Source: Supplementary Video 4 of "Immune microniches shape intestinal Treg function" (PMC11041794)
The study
The authors follow T cells specific for the gut bacterium Helicobacter hepaticus in the mouse intestine, using live imaging, single-cell sequencing and spatial transcriptomics, to study how regulatory T cells and their local tissue surroundings relate to each other.

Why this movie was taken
To film transferred T cells alongside macrophages in the lamina propria of the caecum. Naive TCRHh CD2-DsRed Il10-GFP T cells were transferred into mice colonized with H. hepaticus. Transferred T cells are red (DsRed); GFP (green) reports Il10 expression, so a cell with both can look green-yellow. Antibodies given in vivo label F4/80 (cyan) and CD206 (magenta). In vivo two-photon imaging of the exposed caecum of an anaesthetized mouse. A title card opens the movie. Later frames show magenta solid surfaces with yellow outlines, a white-outlined green-yellow cell and a coloured line; these appear to be software renderings of CD206+ cells, a T cell and its track. Scale bar 10 µm. Frame interval and duration are not stated.

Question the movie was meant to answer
How does an Il10-expressing T cell behave over time in the lamina propria, and where is it relative to CD206+ cells?

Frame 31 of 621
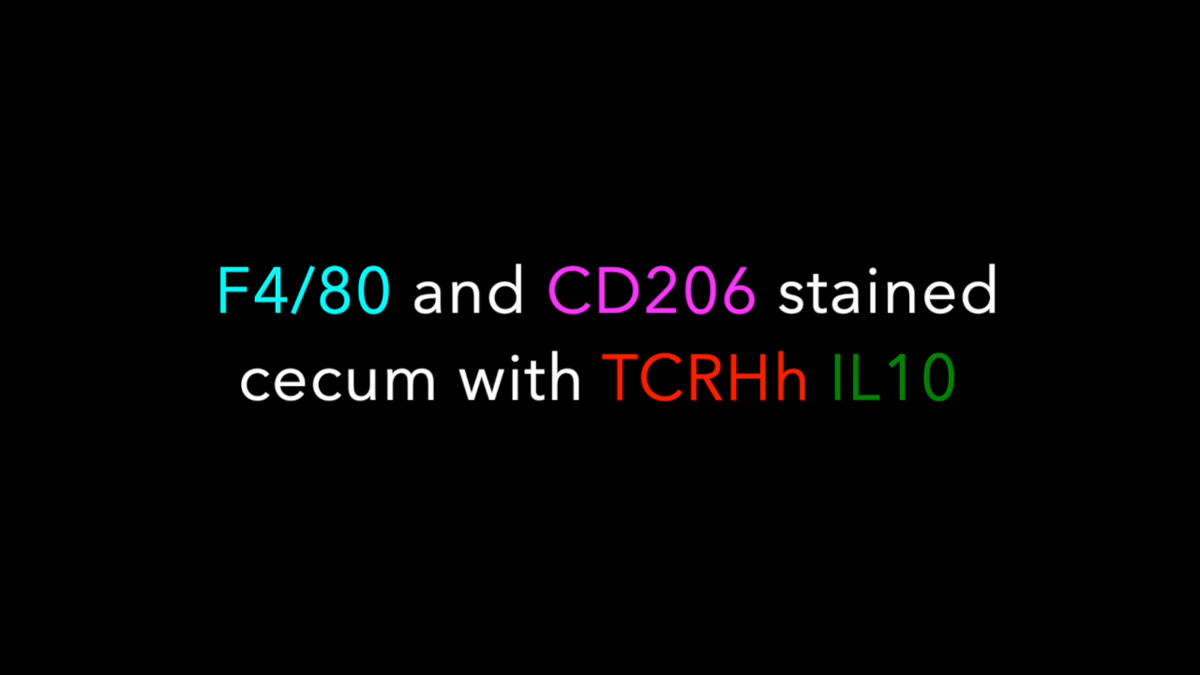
The system is the caecal lamina propria, the connective tissue beneath the epithelium, where CD4 T cells meet antigen from *Helicobacter hepaticus*, a bacterium living in the mucus and crypts. From other work, naive TCRHh cells are primed in gut-draining lymph nodes, and in a healthy colonized host many become Foxp3+ RORγt+ regulatory T cells that home to the gut wall. Resident macrophages there take up debris and microbial products and can present antigen on MHC class II. T cell IL-10 restrains their inflammatory response, so the two cell types can regulate each other locally.

DsRed identifies the transferred cells, and GFP reports Il10 expression, though not secretion or Foxp3 status. F4/80 marks macrophages broadly, and CD206, the mannose receptor, is typical of mature tissue-resident ones. The experiment asks whether an Il10-expressing T cell roams, or slows and lingers near CD206+ cells. Lingering could reflect antigen recognition, chemokine or adhesive retention, or simple crowding, and proximity alone will not separate these.

The tissue's state cannot yet be read: this frame is a title card naming F4/80, CD206, TCRHh and IL10, with no cells visible, so motility, contact and Il10 expression all remain open.

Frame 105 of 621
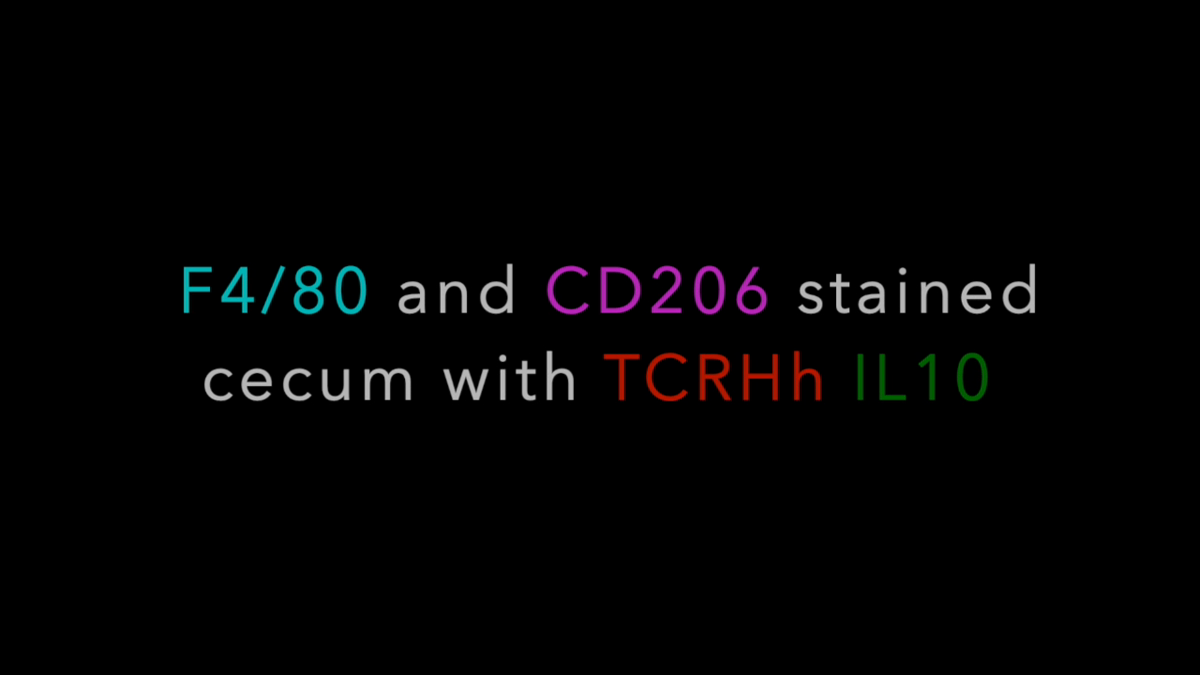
The caecal tissue has not yet come into view: the title card persists and only begins to fade, so the T cells and macrophages have done nothing we can observe, and the fading marker names say nothing about Il10 or CD206 levels. Motility, contact and Il10 expression therefore all remain open.

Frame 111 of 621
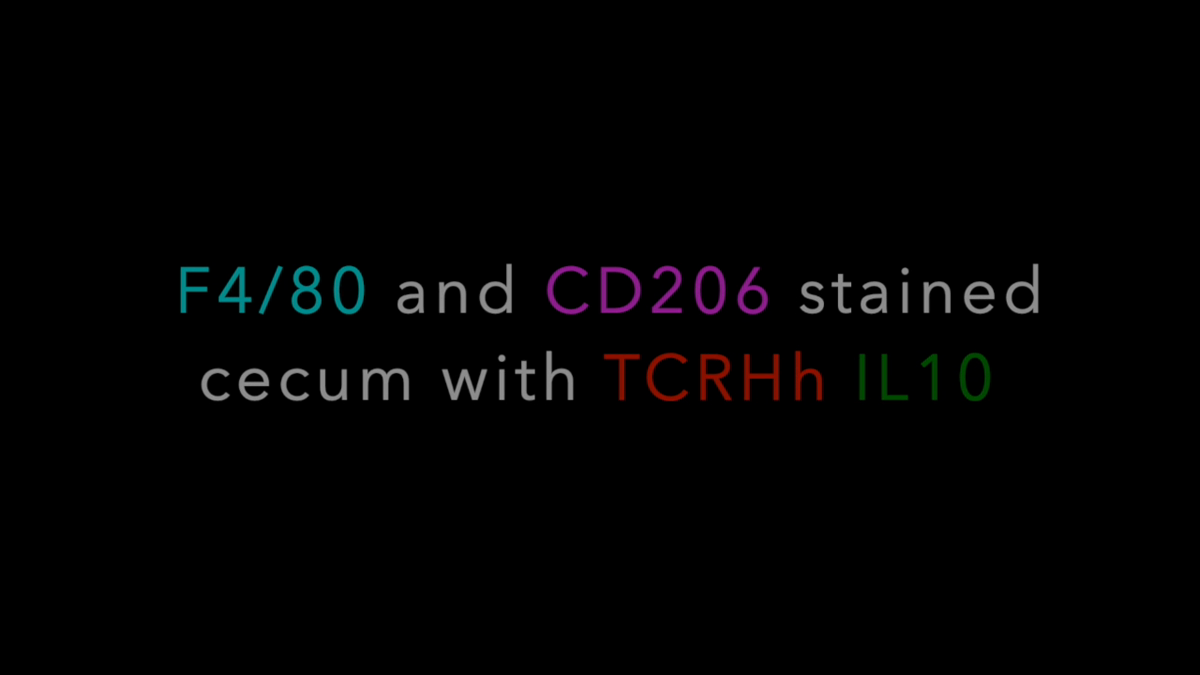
The T cells and macrophages of the caecal lamina propria are still out of view, because only the title card is showing and it continues to fade. This interval therefore adds no evidence about T cell motility, Il10 expression or contact with CD206+ cells, and nothing in the earlier notes needs correcting.

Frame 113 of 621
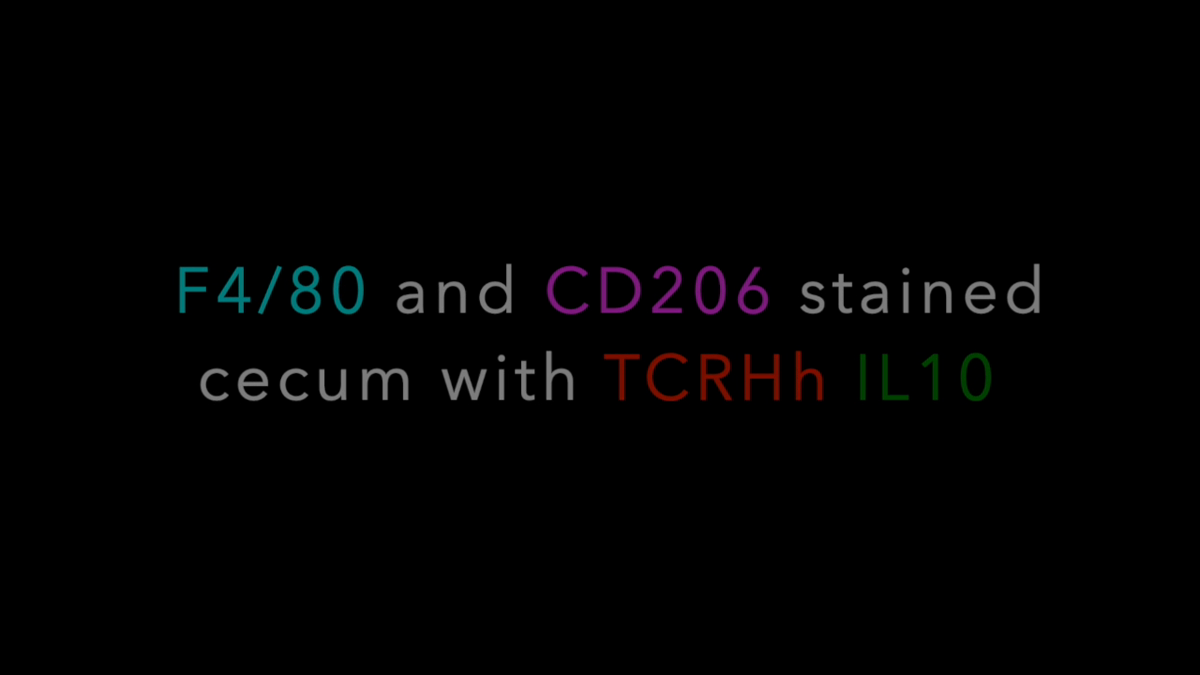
The caecal T cells and macrophages remain unseen, since the title card is still fading and no tissue has appeared behind it. This interval therefore tells us nothing about how the TCRHh cells move, whether they express Il10, or how close they sit to CD206+ macrophages, and the earlier notes stand unchanged.

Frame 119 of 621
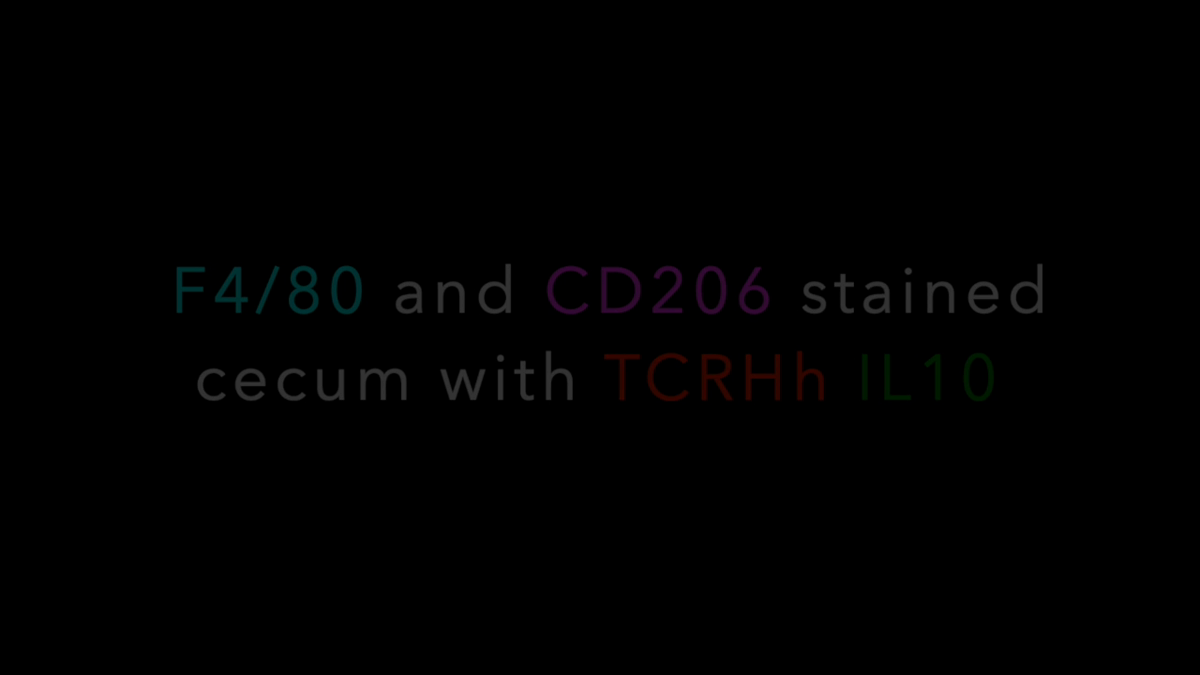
The caecal T cells and macrophages still cannot be observed: the title card has almost faded out, and no tissue, DsRed, GFP, F4/80 or CD206 signal has appeared behind it. This interval therefore adds nothing on how the TCRHh cells move, whether they express Il10 or how near they lie to CD206+ macrophages, and the earlier notes need no correction.

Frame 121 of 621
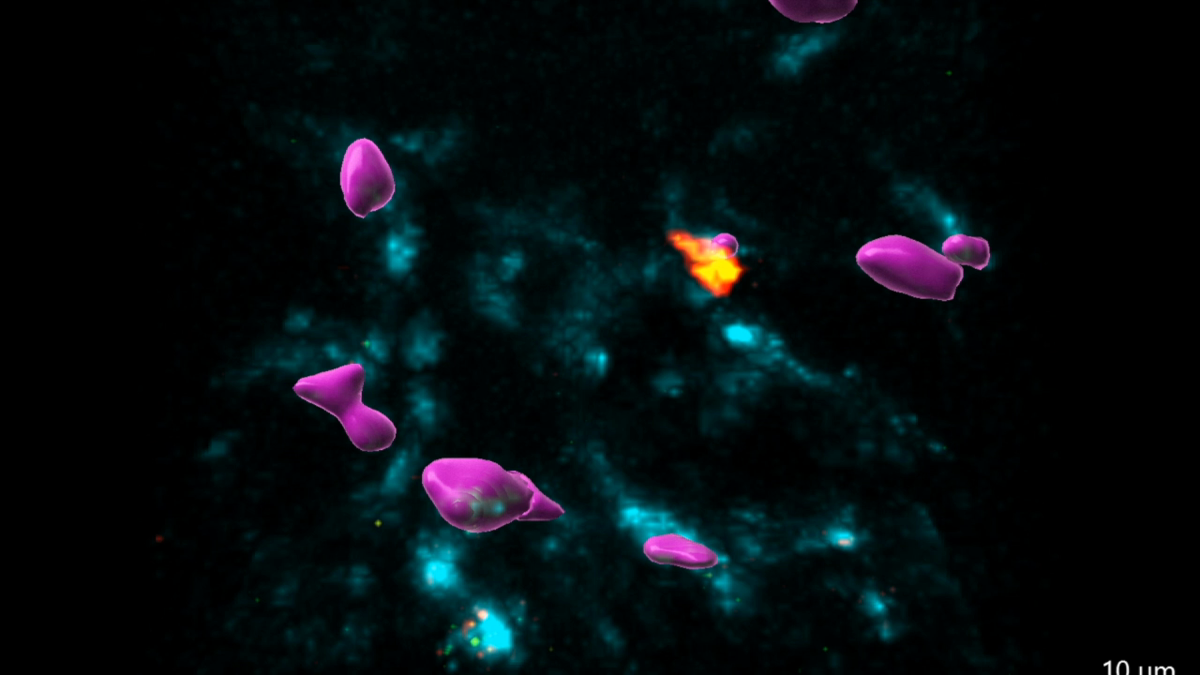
The caecal lamina propria now comes into view, and a transferred TCRHh cell within it has the Il10 locus switched on: DsRed and GFP overlap strongly through most of its body. Because GFP accumulates and persists, this reports recent or ongoing transcription, not IL-10 release at this moment.

The T cell is irregular, with a broad body and a tapered end. That suggests an actively remodelled actin cortex, as in a crawling or probing cell, but a single moment cannot show direction or speed.

F4/80+ macrophages form a patchy meshwork around dark spaces, probably crypts. The CD206+ cells, drawn as rendered surfaces, are sparser, and several lie beside F4/80 signal, consistent with a resident macrophage subset. A small CD206+ piece overlaps the T cell's edge. It could be a macrophage process touching it, a segmentation fragment, or overlap in depth, so contact is plausible but unproven, and antigen recognition remains untested.

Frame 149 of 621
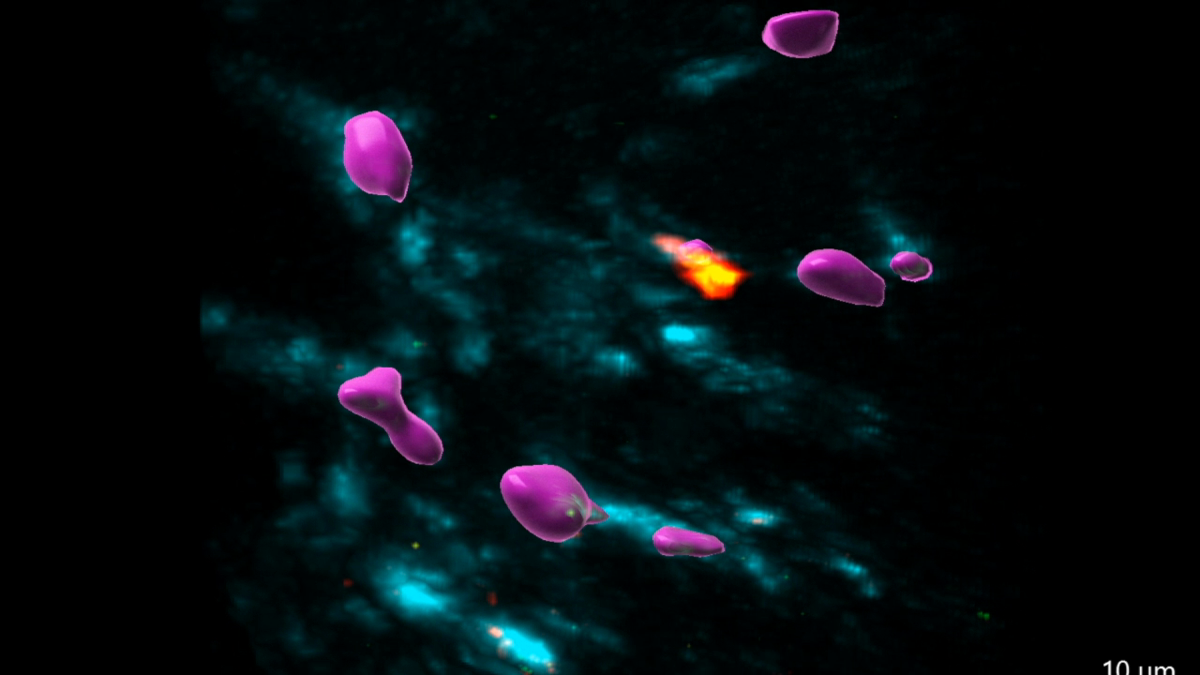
The TCRHh cell and its CD206+ neighbours show no clear movement here. The whole tissue shifts smoothly and together, with nearer and deeper structures sliding past one another, which means the rendered volume is being turned, probably at a single time point. The T cell's apparent approach to the larger CD206+ cell beside it is therefore best read as foreshortening, not migration, and the altered macrophage outlines are not shape changes.

The turn does test the earlier contact question. The small CD206+ piece still overlaps the T cell but slides toward its tapered end and is partly hidden, so the two are probably close in depth, though slightly offset. That makes chance overlap of distant objects less likely, without proving membrane contact or a synapse. The T cell stays elongated from this angle, and its body keeps strong DsRed and GFP overlap, so Il10 reporter expression looks unchanged.

The dark spaces also reshape with viewing angle, so calling them crypts is less secure than my earlier note implied.

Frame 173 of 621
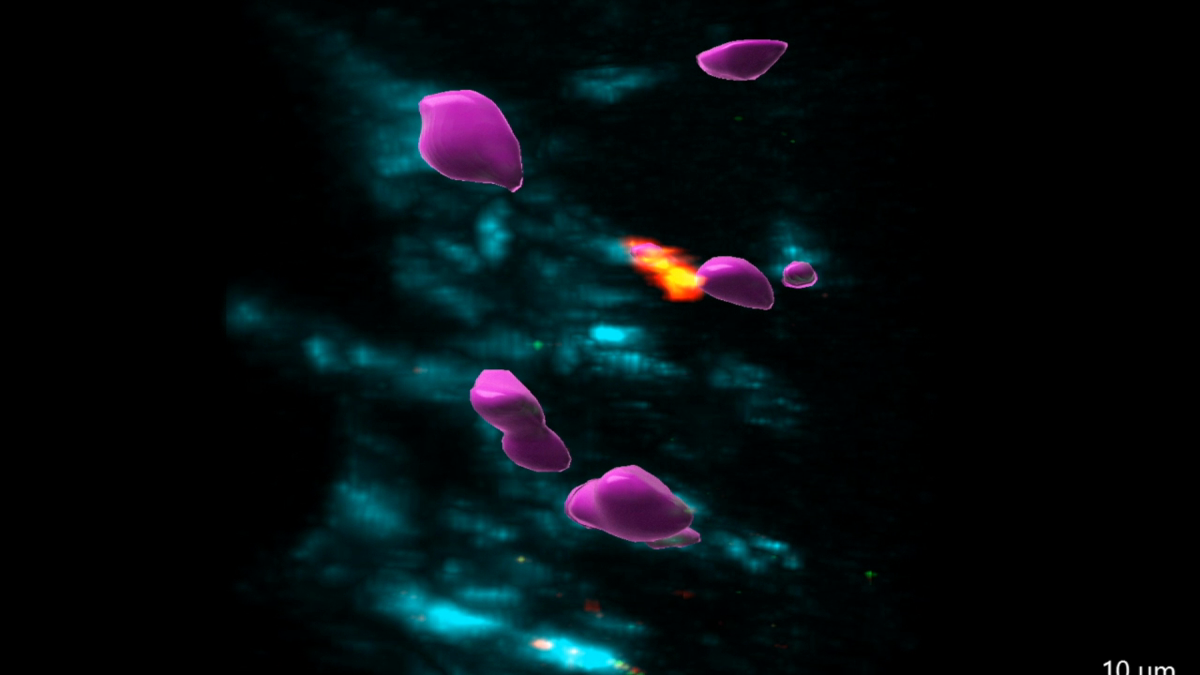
The TCRHh cell is probably not docking onto the larger CD206+ cell, although their outlines now meet. The view is still turning: the gap closes smoothly while the whole tissue shifts in step, and two CD206+ cells lower in the tissue come to overlap in the same way. Since viewing angle can hide separation but not create it, the widest gap seen, at least one T cell length when the tissue first came into view, is the better minimum distance. These two are therefore near neighbours, within possible reach of fine processes or short-range signals, but with no demonstrated membrane contact.

The small CD206+ piece behaves differently. It stays on the T cell's tapered end throughout the turn, which strengthens the case for real closeness, though it could still be a macrophage process or a segmentation fragment. GFP remains strong in the T cell body, so there is no sign of altered Il10 reporter expression. The T cell's streaked edges probably reflect poorer depth resolution from this side, not protrusions.

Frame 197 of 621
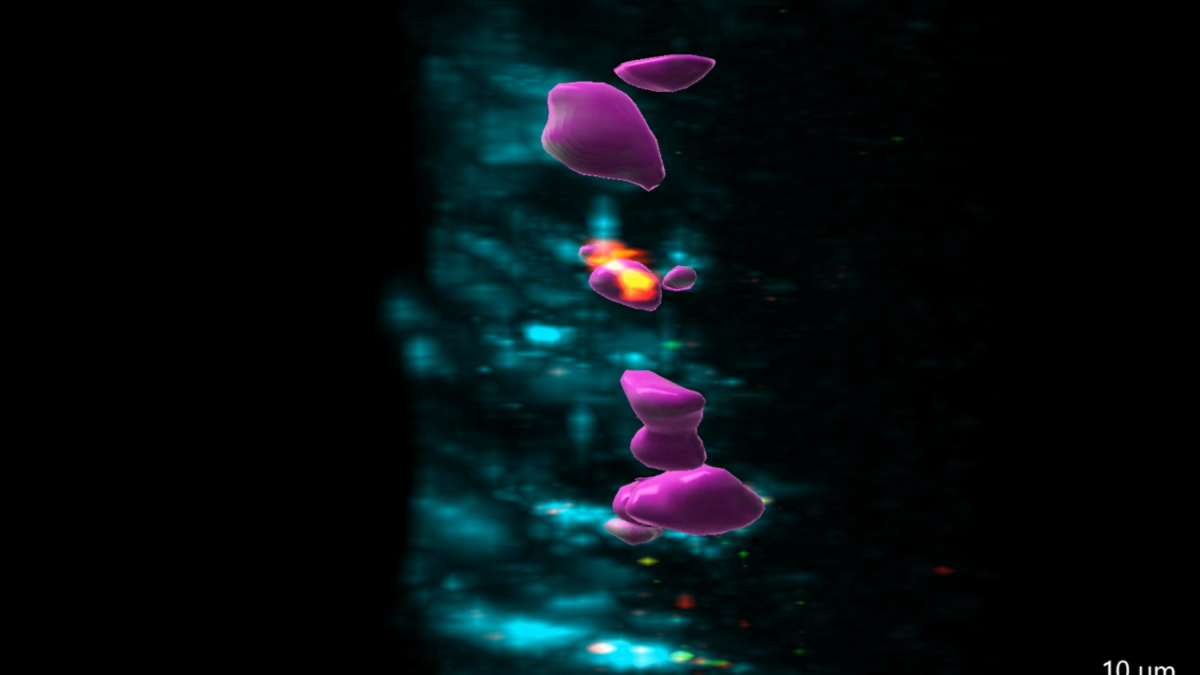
The TCRHh cell has not climbed onto the larger CD206+ cell. As the view keeps turning, its GFP-rich body slides smoothly across that neighbour until the two overlap almost completely, while the whole tissue shifts in step. The gap seen earlier now lies mostly along the line of sight, so this overlap is no evidence of engulfment or a synapse. The T cell is probably on the near side, although blending of raw signal with rendered surfaces makes that order uncertain.

The small CD206+ piece still stays with the T cell's tapered end and now reaches its margin, so it remains the better candidate for true apposition.

Seen closer to edge-on, the T cell and most CD206+ cells fall into a fairly narrow band, with F4/80 signal mainly to one side. They may share a tissue layer, but limited antibody access or imaging depth could produce the same pattern. Migration remains untested.

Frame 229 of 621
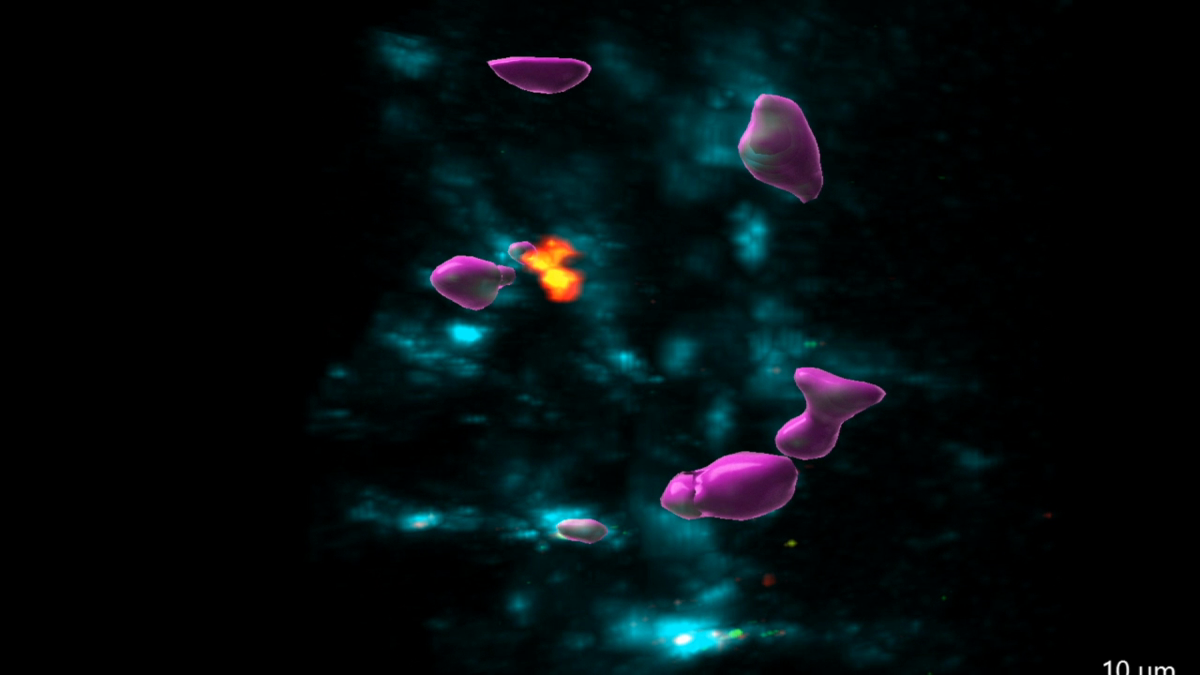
The TCRHh cell has not detached from the larger CD206+ cell: the turning view reopens the gap between them while every structure in the tissue shifts in step. This confirms that the earlier overlap was an alignment in depth, with the two cells remaining close but separate neighbours.

A second small CD206+ piece passes across the T cell's outline and ends up seeming to project from the larger CD206+ cell toward it. When the tissue first came into view face-on, this piece lay beside the larger cell on the side away from the T cell, so its present position is best read as lining up with that cell, not as a macrophage process reaching for the T cell. The first piece still abuts the T cell's tapered end, which favours true apposition there, although a synapse remains unproven.

The T cell now looks two-lobed, with GFP relatively stronger in one lobe. It may be constricted while squeezing through matrix, or uneven depth blur may divide it; two abutting T cells are also possible. Il10 reporter signal persists, and migration is still untested.

